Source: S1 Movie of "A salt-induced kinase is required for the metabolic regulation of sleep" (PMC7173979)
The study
The authors record movement and feeding of C. elegans, measure energy and fat stores, and test what the protein kinase KIN-29, a homolog of mammalian salt-inducible kinases, does in sleep. Part of the work asks whether it matters where in the cell KIN-29 is located, using worms that carry KIN-29 with added nuclear localization signals in a set of sensory neurons.

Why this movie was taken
It appears to be the wild-type reference for a companion movie of a worm with the nuclear-targeted KIN-29. It shows one adult wild-type hermaphrodite alone in a single well of a WorMotel, a multi-well chip filled with agar and spread with a thin layer of bacteria. The paper describes dark-field imaging under red LED light, with no fluorescent marker; the worm appears bright. Single grayscale panel. The video is sped up 8 times; no clock or scale bar is printed, and the frame interval of this movie is not stated.

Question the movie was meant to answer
How does a wild-type adult behave in the well over the recording, in its position, posture and movement?

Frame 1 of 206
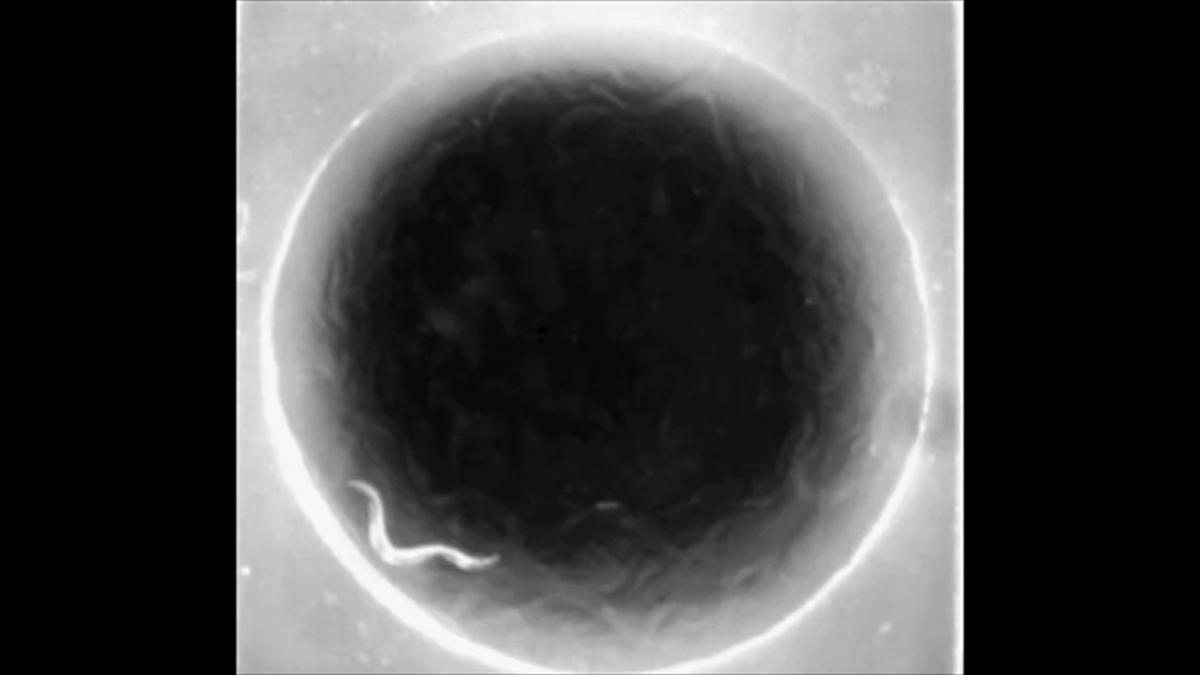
The system is one adult wild-type hermaphrodite, whose behaviour reflects the balance between its locomotor circuit and its arousal state. In *C. elegans* generally, excitatory and inhibitory motor neurons contract dorsal and ventral body-wall muscle in antiphase, so bends travel along the body and push the worm over agar. On food, adults switch between roaming, slow local dwelling and bouts of quiescence, when feeding and movement stop; sleep-promoting neurons such as RIS and ALA can silence these circuits. KIN-29 acts in sensory neurons, where it is thought to link energy stores to sleep by restraining a class II histone deacetylase and so altering gene expression. This worm carries normal KIN-29, so it probably provides the baseline against which forcing the kinase into the nucleus is judged.

At the start, the worm lies near the well's edge, its body held in several alternating bends with both tapered ends curved. That is the posture of crawling, and it argues against a fully relaxed, straightened body, but a still frame cannot separate movement from a pause. Faint curved marks in the bacterial layer, densest toward the periphery, are probably tracks from earlier crawling. Head and tail cannot be told apart confidently yet, and pharyngeal pumping is not resolved.

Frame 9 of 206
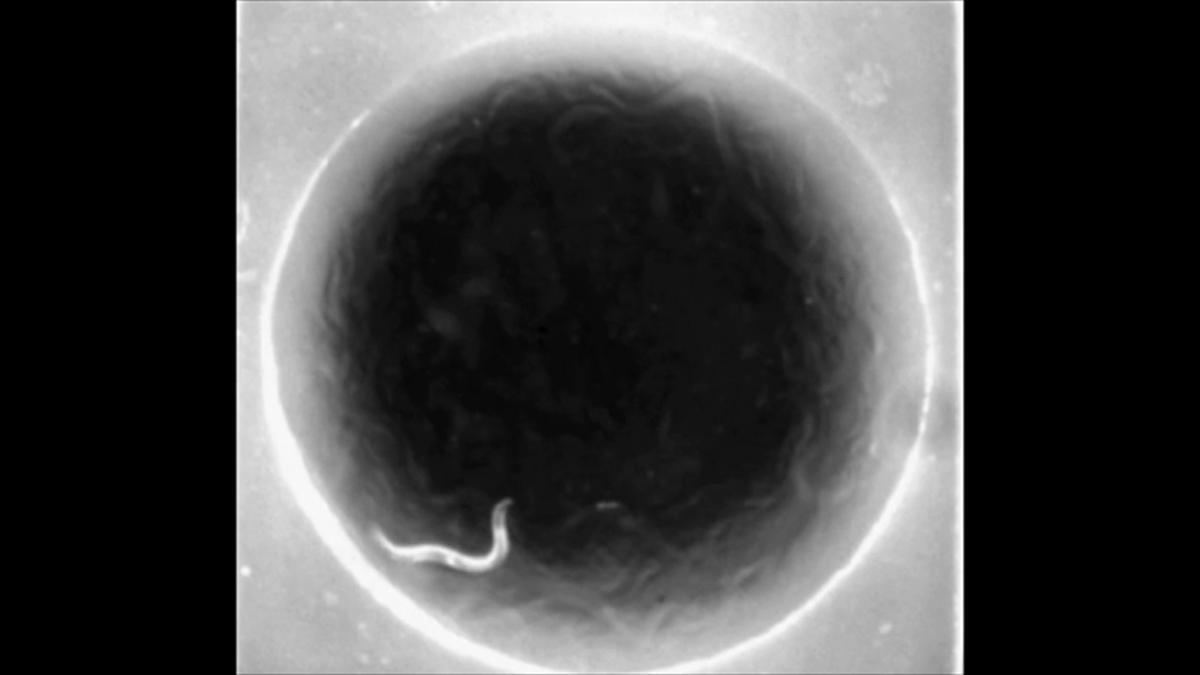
The worm is awake and crawling, which settles the question left open by the first still. It advances about a quarter to a third of a body length, led by the end farther from the nearby well wall. That end swings into a hooked bend toward the well's interior and then extends along the new heading. The trailing end is drawn along the path the body already occupied, and the mid-body bends stay nearly fixed on the agar while the body slides through them. This is what low-slip undulation looks like: each bend passes backward along the body as muscle segments contract in turn.

The leading end is therefore probably the head, with head and neck motor neurons setting the new bend and B-type motor neurons passing it rearward through proprioceptive coupling. A reversal driven by A-type neurons remains possible. The posture changes in steps, but repeated video frames could cause that, so they are not evidence of pauses.

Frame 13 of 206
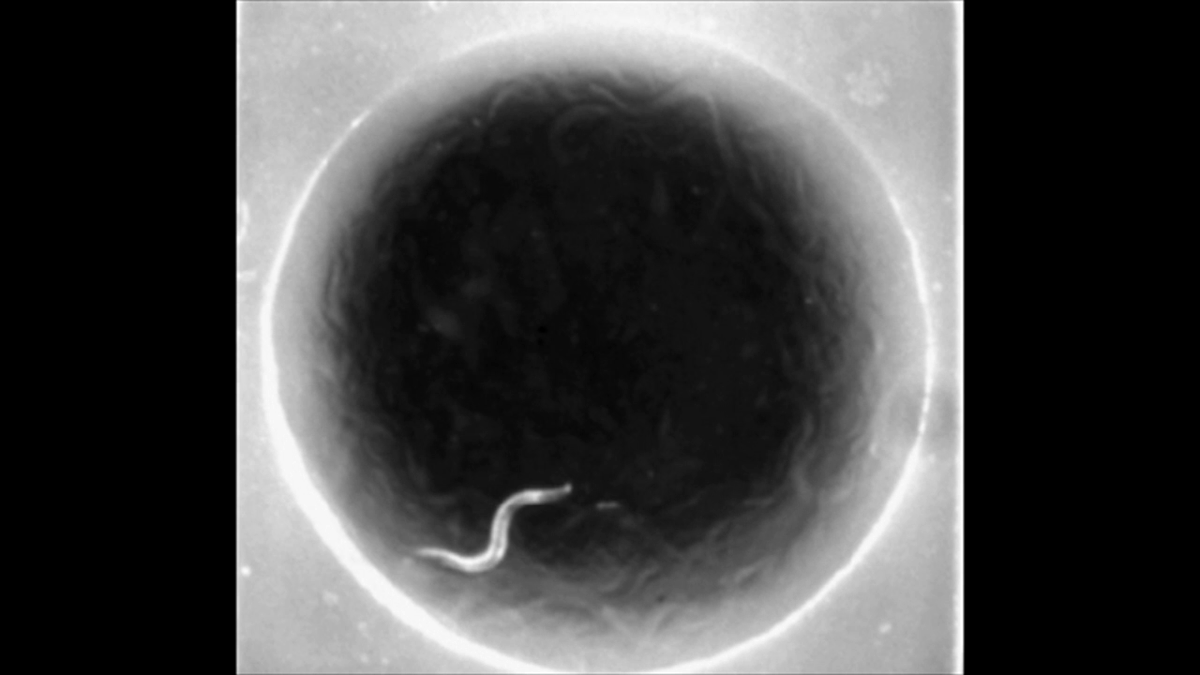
The worm keeps crawling forward, in the same direction and with the same end leading, so its forward locomotor circuit is still engaged and there is no sign of quiescence. It advances another quarter to a third of a body length. The small hook seen earlier at the leading tip has become a full bend behind the head, and the head has extended along a new heading, roughly along the inner margin of the track-rich periphery. The deep bend stays at almost the same place on the agar but now lies nearer the tail, so the wave has passed backward relative to the body.

The trailing end draws out into a fine, whip-like taper while the leading end is blunter, as expected of a hermaphrodite's tail and head. This strengthens the head assignment and makes a reversal less likely. Each camera image is repeated for three or four video frames, so the unchanged posture before this advance is not a rest: the whole advance is the travel between two successive images, brisker than the step before it.

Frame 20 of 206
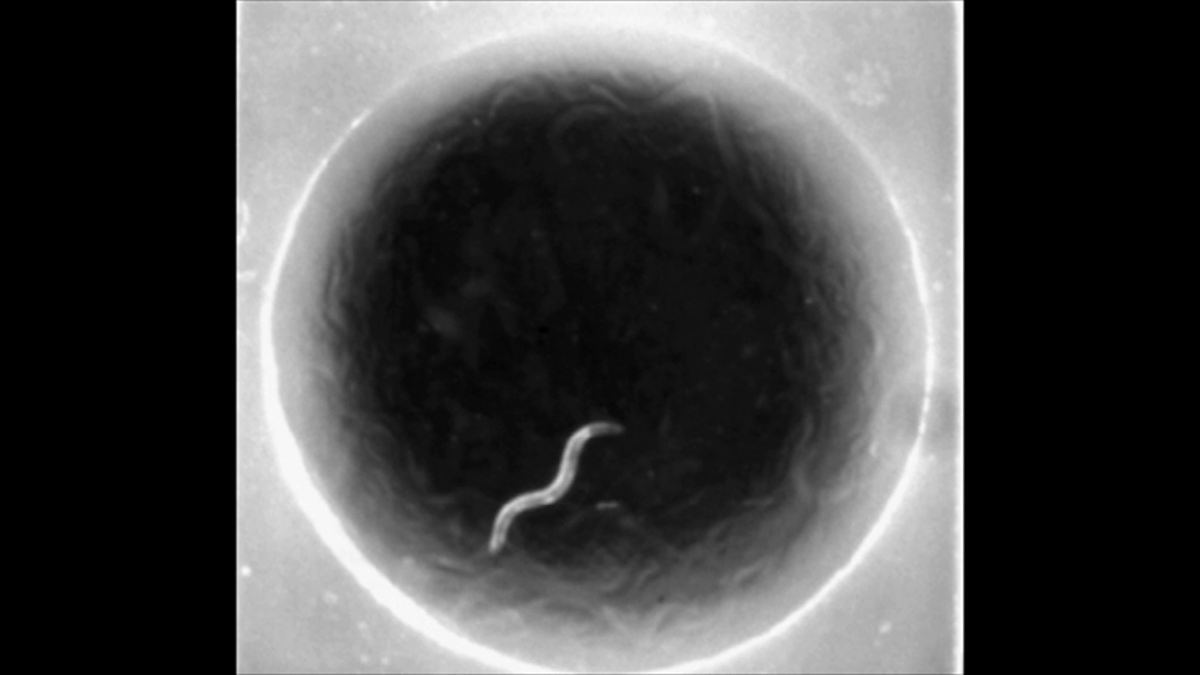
The worm sustains its forward run and turns it away from the wall, so its forward-crawling circuit remains active and it is still awake. It covers nearly half a body length. The leading end first bends sharply toward the well's centre, then swings to the opposite side, while the earlier bends are displaced tailward. Alternating swings like these fit head motor neurons activating dorsal and ventral muscle in turn, with the body wave carrying each bend backward. The net course now leads off the track-rich periphery, correcting the earlier impression that the worm would follow its margin.

The tail has been pulled through the deep bend, leaving a faint furrow where it had lain, which supports reading the curved marks as crawling tracks. The trailing end now looks blunt, so taper is weaker evidence for the head than I suggested. Persistent travel in one direction is better evidence, since spontaneous reversals in *C. elegans* are usually brief.

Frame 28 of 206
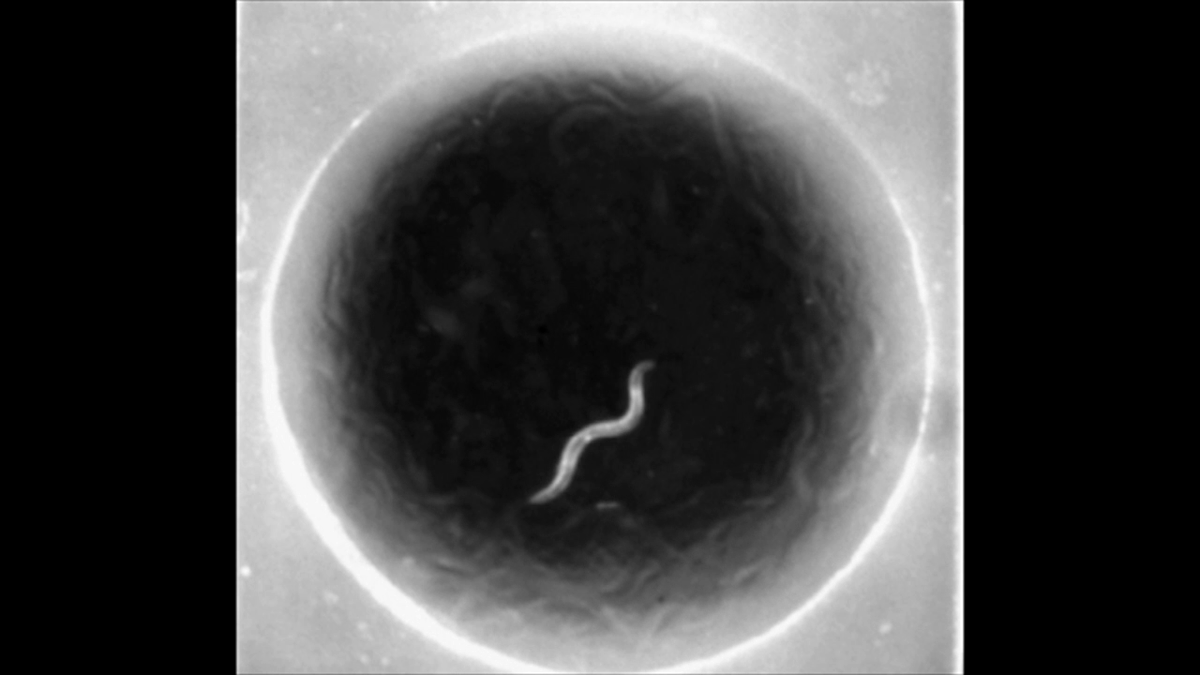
The worm's forward run continues without reversal or rest, carrying it from the edge zone into the middle of the well, so its forward motor circuit is still dominating and it remains awake. It advances roughly a third of a body length. The head swings first to one side and then hooks to the other, and these new bends join a wave with a fairly regular wavelength. Older bends stay almost in place on the agar as the body slides through them. The alternating swings roughly balance, so the course is nearly straight, more like roaming than dwelling, though one short run cannot establish that state.

The leading sixth or so of the body scatters less light than the trunk behind it. That probably marks the pharynx ahead of the granule-rich intestine, independently supporting the head assignment. The trailing end again looks tapered, so its earlier blunt appearance was probably posture or blur. Pharyngeal pumping, and therefore feeding, remains unresolved.

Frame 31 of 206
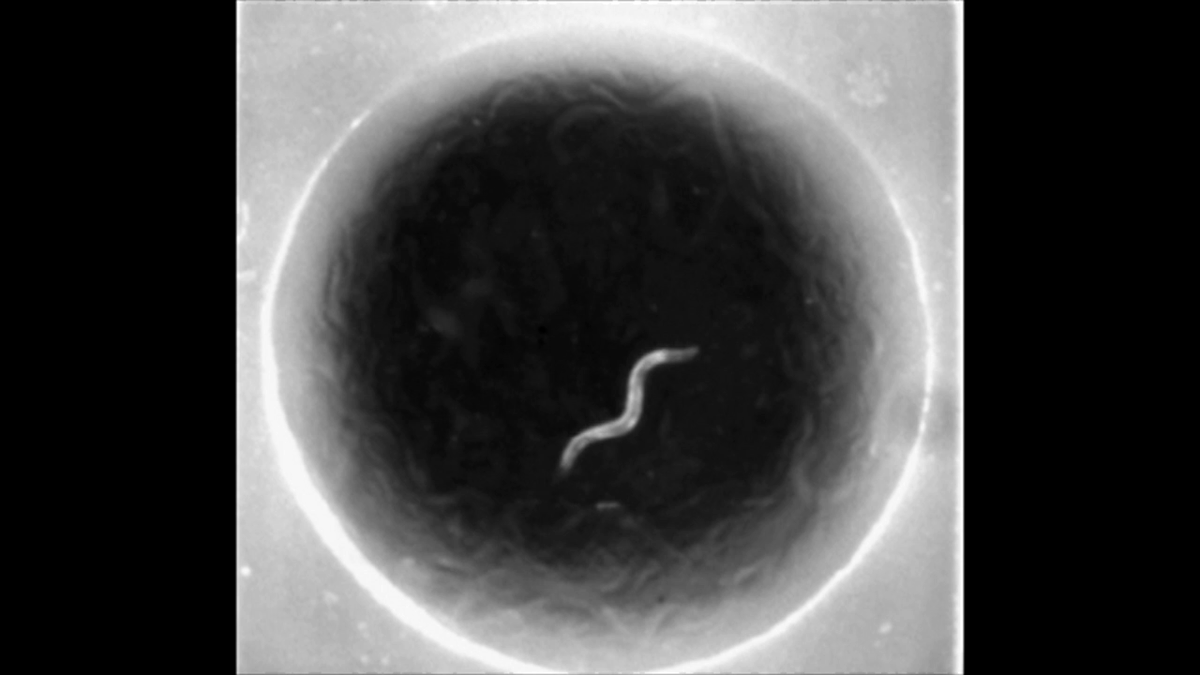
The worm extends the same forward run by about a quarter of a body length, so its forward motor circuit remains engaged and nothing yet suggests quiescence. The slight hook at the head has grown into a full bend just behind it, and the head now reaches out along that side. Muscle on the inside of this bend is probably contracting while the opposing muscle relaxes, with the curvature being handed to the next segments. The mid-body bend hardly shifts on the agar, and the tail slides into the place the rear trunk had occupied, so most of the wave is still converted into forward travel with little slip.

The dimmer front section moves with the head and ends sharply at the brighter trunk. This favours anatomy, probably the pharynx–intestine boundary, over uneven lighting. The advance again comes as one jump after matching frames, so it does not show a true pause.

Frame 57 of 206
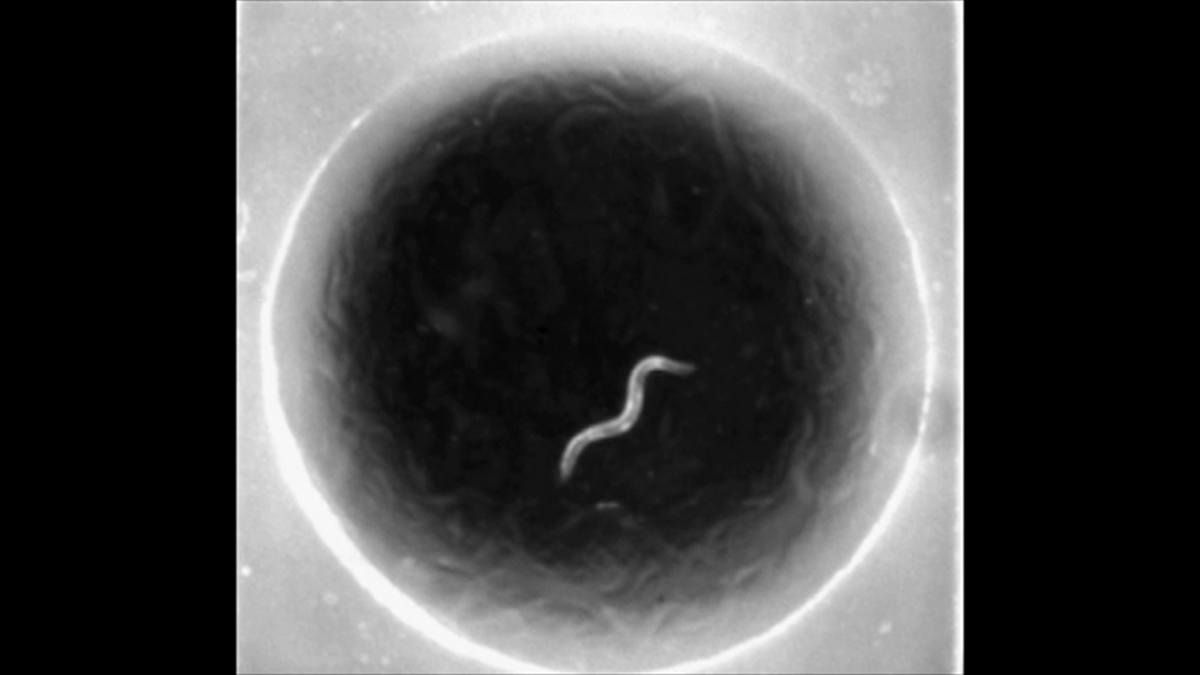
The worm's forward run gives way to small back-and-forth movements, so it ends almost where it began but is still awake. It first pushes forward by less than a tenth of a body length, then slides backward along its own track in unequal stages, by about a fifth of a body length in all, with most of that in one step near frame 46, until the tail projects behind its starting position. The mid-body bends keep nearly the same place on the agar, so this is a short, low-slip reversal rather than passive drift. In *C. elegans*, such backing usually reflects a switch from AVB/B-type to AVA/A-type motor drive.

The head then hooks sharply to the opposite side and extends again as the tail draws slightly forward, suggesting that forward drive is returning. Short, slow reversals with little net travel resemble dwelling on food, where animals typically show slow forward movement with frequent short reversals (PMC8660023), which weakens the earlier roaming suggestion. Head activity argues against sustained quiescence, but feeding cannot be seen.

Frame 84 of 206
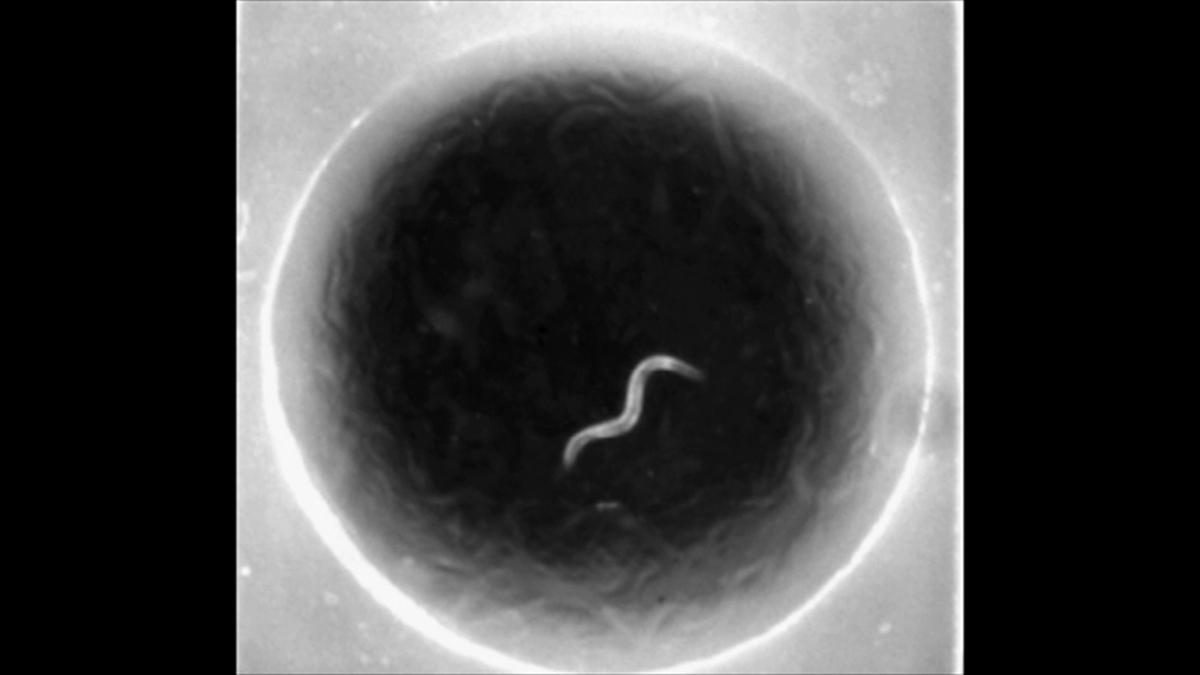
The worm now stays almost in place: forward thrust has nearly stopped while the head still moves, and then the head settles too. The head first straightens, with the tail perhaps edging back slightly, then hooks sharply to one side near frame 65 and extends along a slightly different heading as the tail draws forward. By frame 80 the worm has crept forward a little over a tenth of a body length, but at frame 84 head and anterior intestine slip back by about 7%, roughly half of that gain, and the tail by about 3%. The forward drive suggested at the last note therefore did not grow into a run. Head motor neurons probably make these bends without the trunk passing on a full wave.

From about frame 69 to 80 the posture is nearly constant, and each of three successive camera images adds only about 1–3% of a body length. This is a real slowdown and not an effect of repeated frames, but it is not complete stillness. The trunk keeps its crawling bends. A pause during dwelling, perhaps to feed, is most likely. The small backward slip that ends it makes the onset of quiescence less likely, though pumping is not visible.

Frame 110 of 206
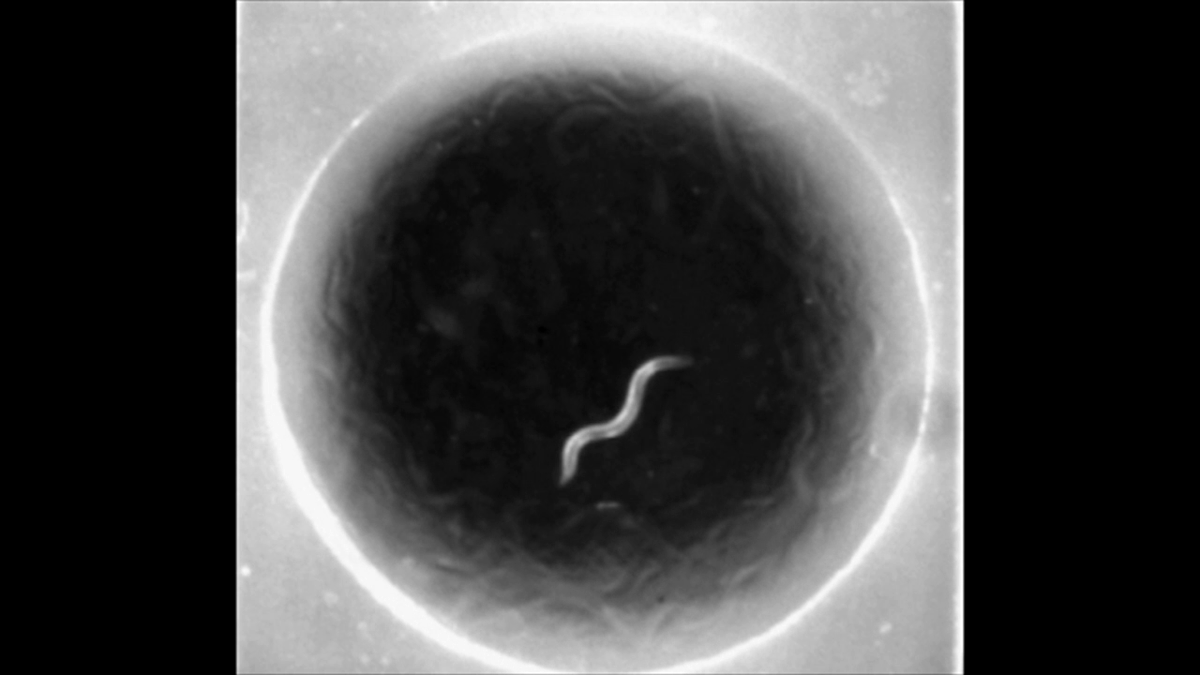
The worm is still awake but barely travelling. It is almost motionless from about frame 88 to 95, then creeps backward, and over the interval it slips back along its own track by roughly a tenth of a body length, with no return to forward crawling. The tail gradually pushes out behind while the head is drawn back, and the trunk bends stay nearly fixed on the agar, so the body slides through them. Relaxing muscle alone would tend to push both ends outward, so this is better read as a weak, slow reversal, probably from mild AVA/A-type motor drive slightly outweighing forward drive.

The head also makes a small nod near frame 99, and its heading turns by about 30° as it is drawn back. The bend just behind it is kept, so part of this turn is probably passive, the head following the path the neck had occupied. This continuing movement weakens the earlier suggestion that quiescence was beginning. Dwelling on food fits better, as in other wild-type adults that make small forward and backward shifts while grazing. A drowsy slowing before quiescence remains possible, because feeding still cannot be resolved.

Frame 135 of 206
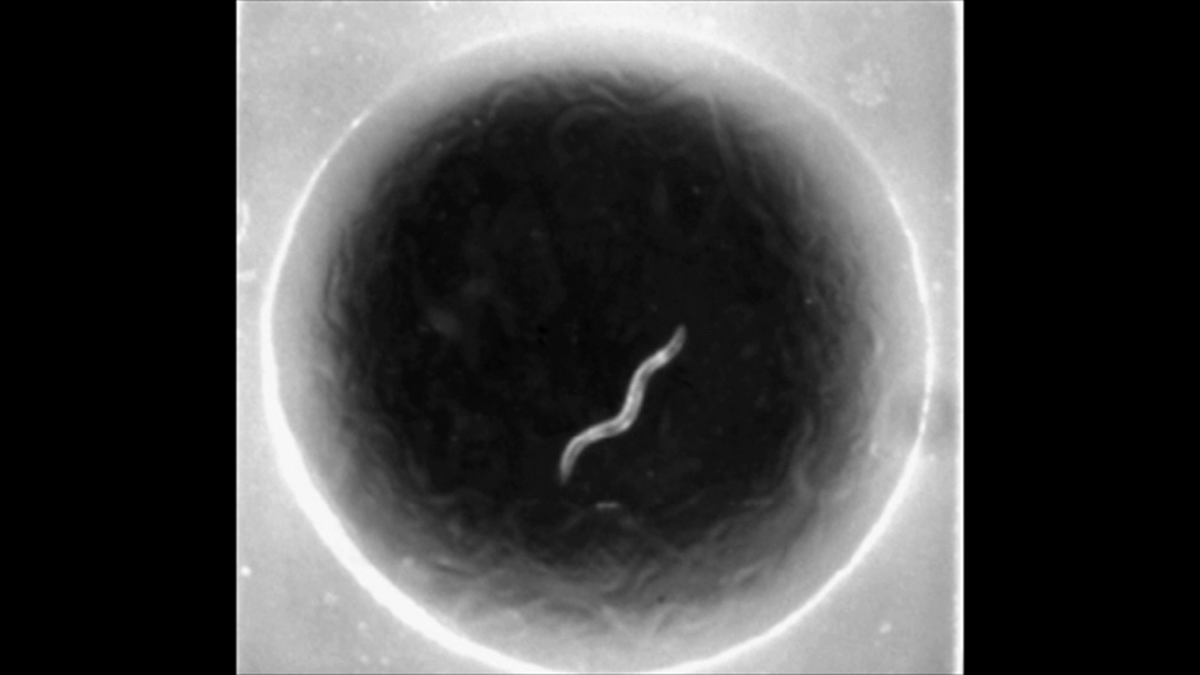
The worm stays awake and dwells in place, with its motor circuit switching from weak backward drive to weak forward drive. It first finishes the slow reversal, the tail sliding back about another twentieth of a body length as the head is drawn in. The head then swings across to the opposite side, and the tail is pulled forward by about the same small amount. From frame 127 the tail holds still while the head extends, then hooks again, so head motor neurons are probably steering without recruiting a full body wave.

The trunk bends become shallower, especially toward the tail, probably because dorsal and ventral muscle contract less unequally. A flatter body also occurs in quiescent worms, but the active head argues against quiescence here. Repeated head swings with almost no net travel strengthen the dwelling interpretation; feeding remains unseen. A bright spot at the rear of the dim head region moves with the worm, consistent with the anterior intestine.

